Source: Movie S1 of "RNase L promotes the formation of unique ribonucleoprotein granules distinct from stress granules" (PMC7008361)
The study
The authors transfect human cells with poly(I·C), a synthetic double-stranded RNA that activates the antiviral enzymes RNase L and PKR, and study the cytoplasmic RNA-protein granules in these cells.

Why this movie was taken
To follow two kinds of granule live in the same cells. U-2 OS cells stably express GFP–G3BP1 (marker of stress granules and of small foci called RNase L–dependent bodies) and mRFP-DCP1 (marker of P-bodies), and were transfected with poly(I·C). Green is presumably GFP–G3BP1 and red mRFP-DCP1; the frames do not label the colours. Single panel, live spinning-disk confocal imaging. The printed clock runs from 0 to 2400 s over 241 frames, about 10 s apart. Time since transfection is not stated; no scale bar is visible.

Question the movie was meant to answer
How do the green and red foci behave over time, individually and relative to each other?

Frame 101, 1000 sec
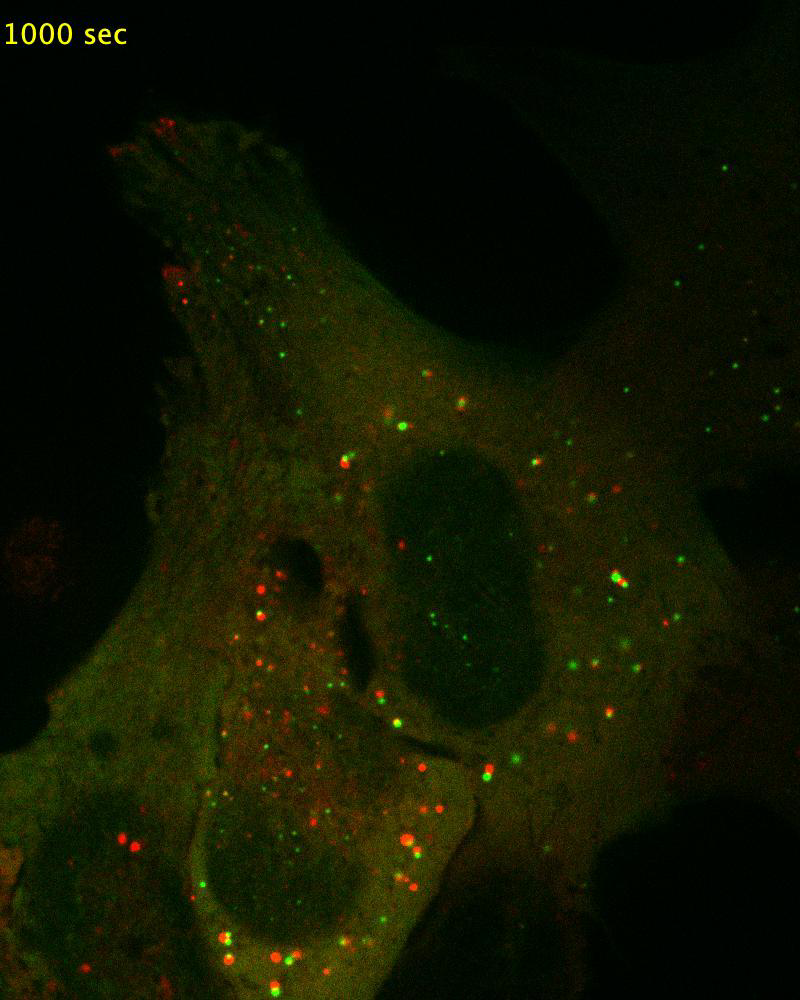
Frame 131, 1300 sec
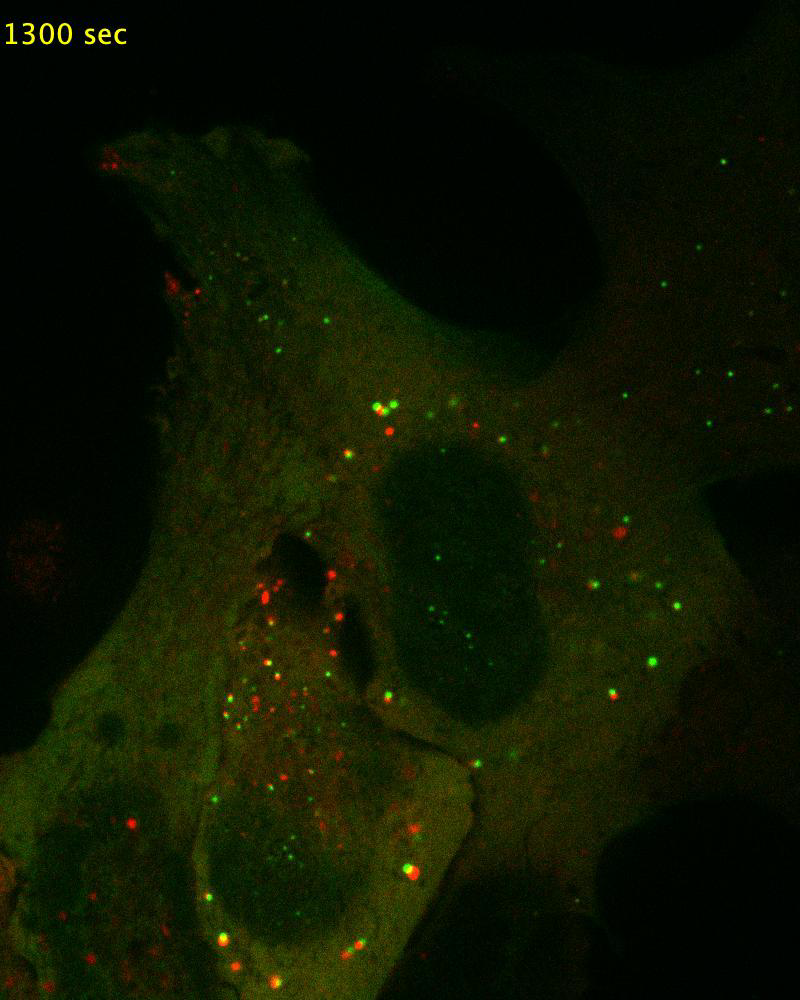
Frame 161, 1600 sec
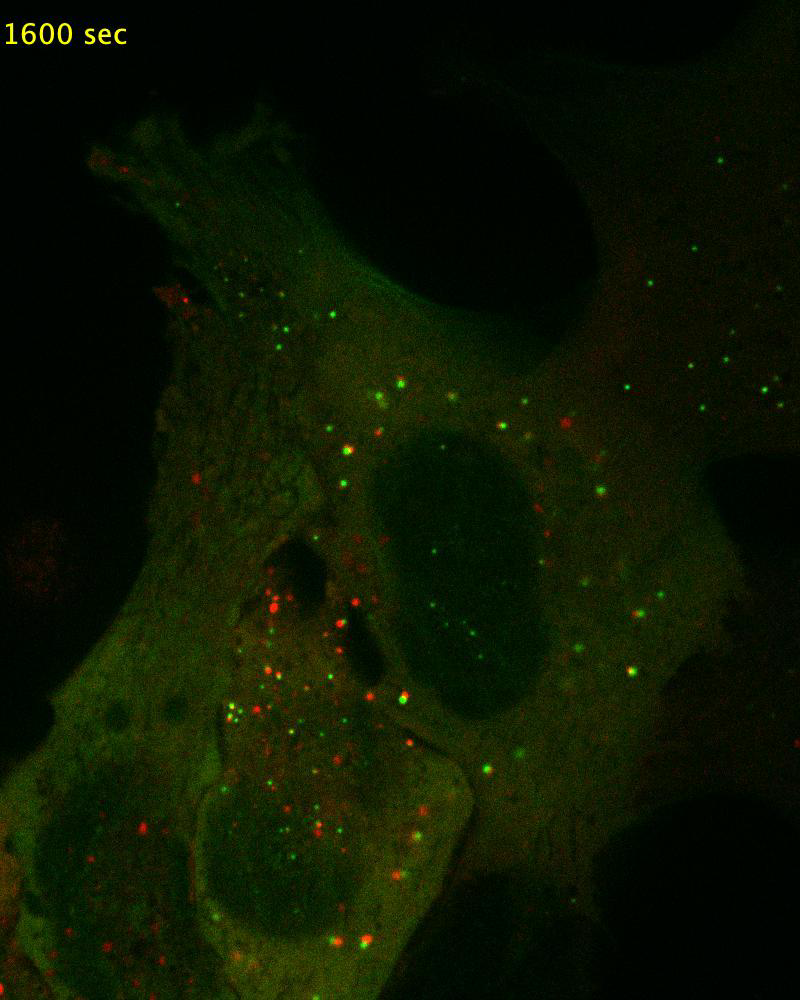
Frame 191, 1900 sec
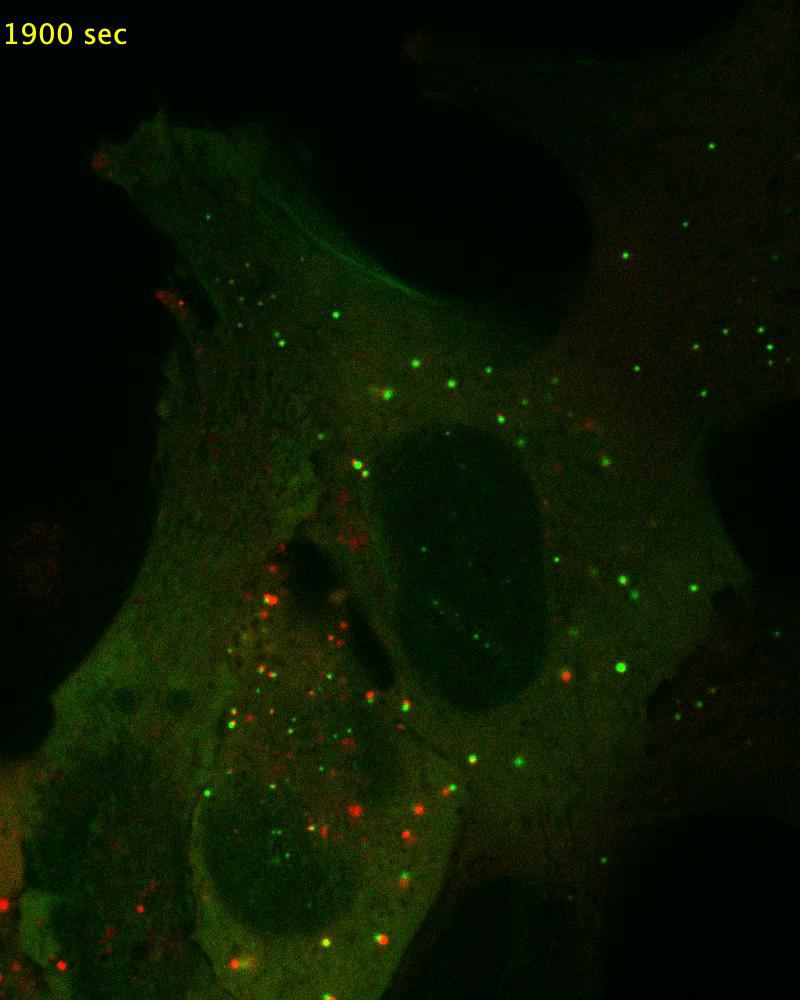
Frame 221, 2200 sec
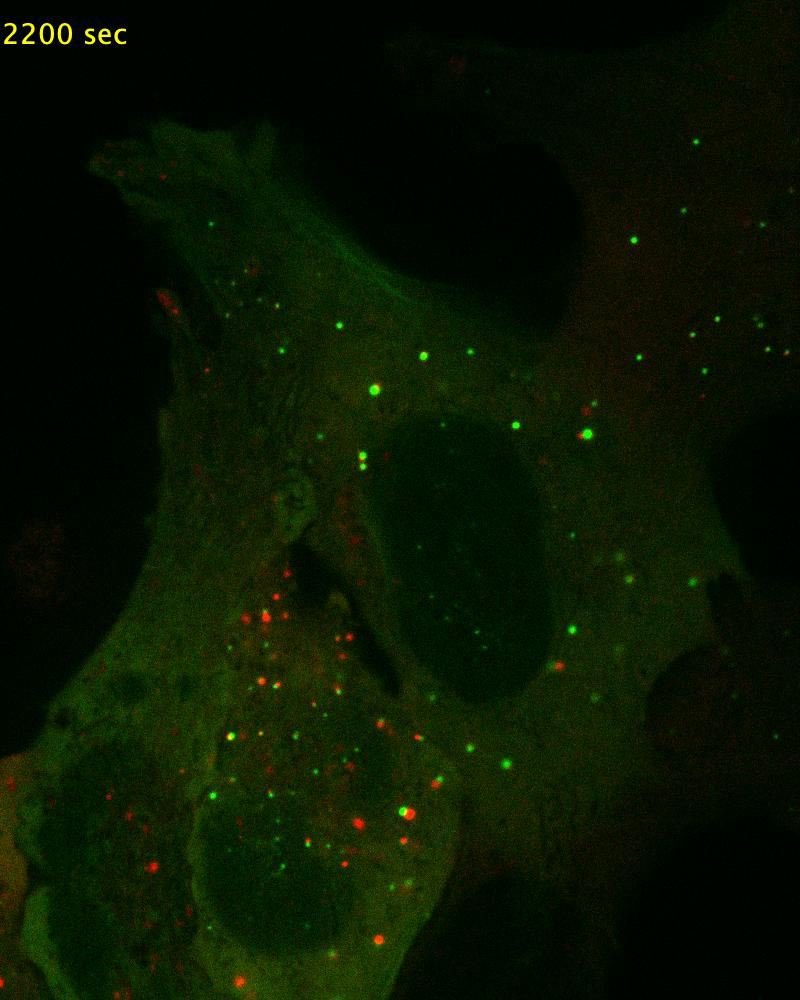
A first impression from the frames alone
G3BP1 foci without DCP1 form a stable, nearly linear array inside the nuclear outline. The frames show several tiny G3BP1 foci in an oblique, beaded row across the lower nucleus. The row is recognisable from about 1000 s to near the end and shifts with the nucleus, while cytoplasmic bodies rearrange. No DCP1 signal is obvious in it, although DCP1 foci crossed the same outline during the first 500 s. G3BP1 is mainly cytoplasmic, so RNase L-dependent bodies alone do not predict this pattern. Inference: the foci may sit on retained nuclear RNA or chromatin, or in a narrow nuclear groove or on its surface. The linear arrangement gives some weight to a groove.

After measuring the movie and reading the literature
"Nuclear" granule row probably sits in a nuclear fold
In one cell, a row of small stress-related granules that seems to lie inside the nucleus most likely sits in cytoplasm, probably in a fold pressed into the nucleus, rather than being a new kind of nuclear body.

What would decide this cannot be run here: there is no z-stack, lamin or DNA marker, and no mock-transfected movie. The position of the foci in depth is therefore inferred, from one nucleus.

The first reader saw small G3BP1 foci without DCP1 in a stable oblique row inside the nuclear outline, and suggested retained nuclear RNA or chromatin, the nuclear surface, or a groove, with some weight on the groove. The foci are real. The adjectives hold less well. Only 1 of 10 foci was followed to the end; they shift relative to each other by 6.0 px in five minutes, against 9.6 px for cytoplasmic granules relative to the same group, with no smaller raw motion. Alignment beats chance in 2 of 9 frames. Nuclear foci were red-poorer than cytoplasmic ones in 3 of 5 frames but not in the last 2, and 51-74% of cytoplasmic green foci fell within their range.

The earlier movie suggests what the row is. Averaged red in frames 25-91 reveals a bright band that starts at a notch in the nucleus's left edge and runs obliquely across it, with bright P-bodies in it and green foci on or beside it. Diffuse red along the row beat random lines in 6 of 8 frames; frames 63 and 131 did not clear the test, and the line was placed by eye. An unconstrained band search was inconsistent. Red-dominant foci then leave the outline (10.6 per frame to 0.6 by frames 120-160) while green foci stay. Whether a closing fold, focal drift or bleaching dominates is untested.

Other movies mostly agree. G3BP1 foci lie within nuclear outlines in 3 of 4 opened. In other4, 1 of 2 nuclei shows them beside a clear cleft; in other2, one touches a DCP1 body. In other5, inferred to be the RNase L knockout, many lie within outlines but without a visible fold, which favours cytoplasm above or below the nucleus there.

The source paper does not comment on it in the passages read, and Figures 1, 2, 3 and 6 do not plot it. Nuclear folds and cytoplasm-filled invaginations are known, and RNA-protein-rich invaginations were reported after a bacterial toxin.

I conclude that the foci are cytoplasmic (about 92%), most likely in a fold (about 70%). True nucleoplasmic bodies remain possible at about 7%. A z-stack with lamin would settle it.

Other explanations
1. Foci above or below the nucleus within optical depth, without a fold: about 22%. For: scattered foci without a visible fold here and in other nuclei. Against, for this row: the notch and continuous band.
2. True nucleoplasmic G3BP1 bodies on RNA or chromatin: about 7%. For: partial common motion and red-poorness in 3 of 5 frames. Against: cytoplasmic signal at the row (6 of 8 frames), a similar appearance in other conditions, and no obvious nuclear G3BP1 foci in the fixed Figures 1 and 2. Not excluded.
3. Camera or compression artefact: about 1%. Compression rings surround bright foci, but the foci move and persist.
4. Red bleaching as the whole cause of 'no DCP1': unlikely, since cytoplasmic red foci are still detected late (16-35 per frame); it may contribute.

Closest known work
Nearest opened: PMC6824578 (passages; abstract). A bacterial toxin induces deep cytoplasmic invaginations of the nucleus rich in messenger ribonucleoproteins; the authors argue these are unlikely to be SGs or P-bodies invaginated into the nucleus. Same: RNA-protein material in nuclear invaginations. Differs: cause, size, composition, no RLBs.
PMC9243388 (opened at passages): review separating surface nuclear folds from tubular invaginations with a cytoplasmic core. Same: the geometry. Differs: the passages read describe no G3BP1 granules or P-bodies.
PMC11234502 (opened at passages): antiviral condensate review; the passages read do not describe nuclear G3BP1 bodies.
PMC6351838 (abstract only): tau-induced invaginations and mRNA accumulation. PMC11998503 (abstract only): a pseudorabies virus protein draws G3BPs into the nucleus; differs in needing that protein.
Left as new: only that G3BP1 foci of this kind can lie in what looks like a nuclear fold, in one cell.

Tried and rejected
A first focus-detection script crashed and was redone. The automatic nuclear mask includes side bulges in early frames and at times cuts out the notch, so mask centroids and area were not used as evidence. An unconstrained search for the best red band gave inconsistent lines, some near the nuclear edge, and was replaced by a fixed line with a random-line null; that replacement was chosen after seeing the band. The first row-linearity estimate mixed in off-row foci. The first count of red foci had its threshold in the noise (84 per frame) and was redone with a strict threshold and a cytoplasmic positive control. The nuclear-edge profile as a test of focal drift was not decisive.

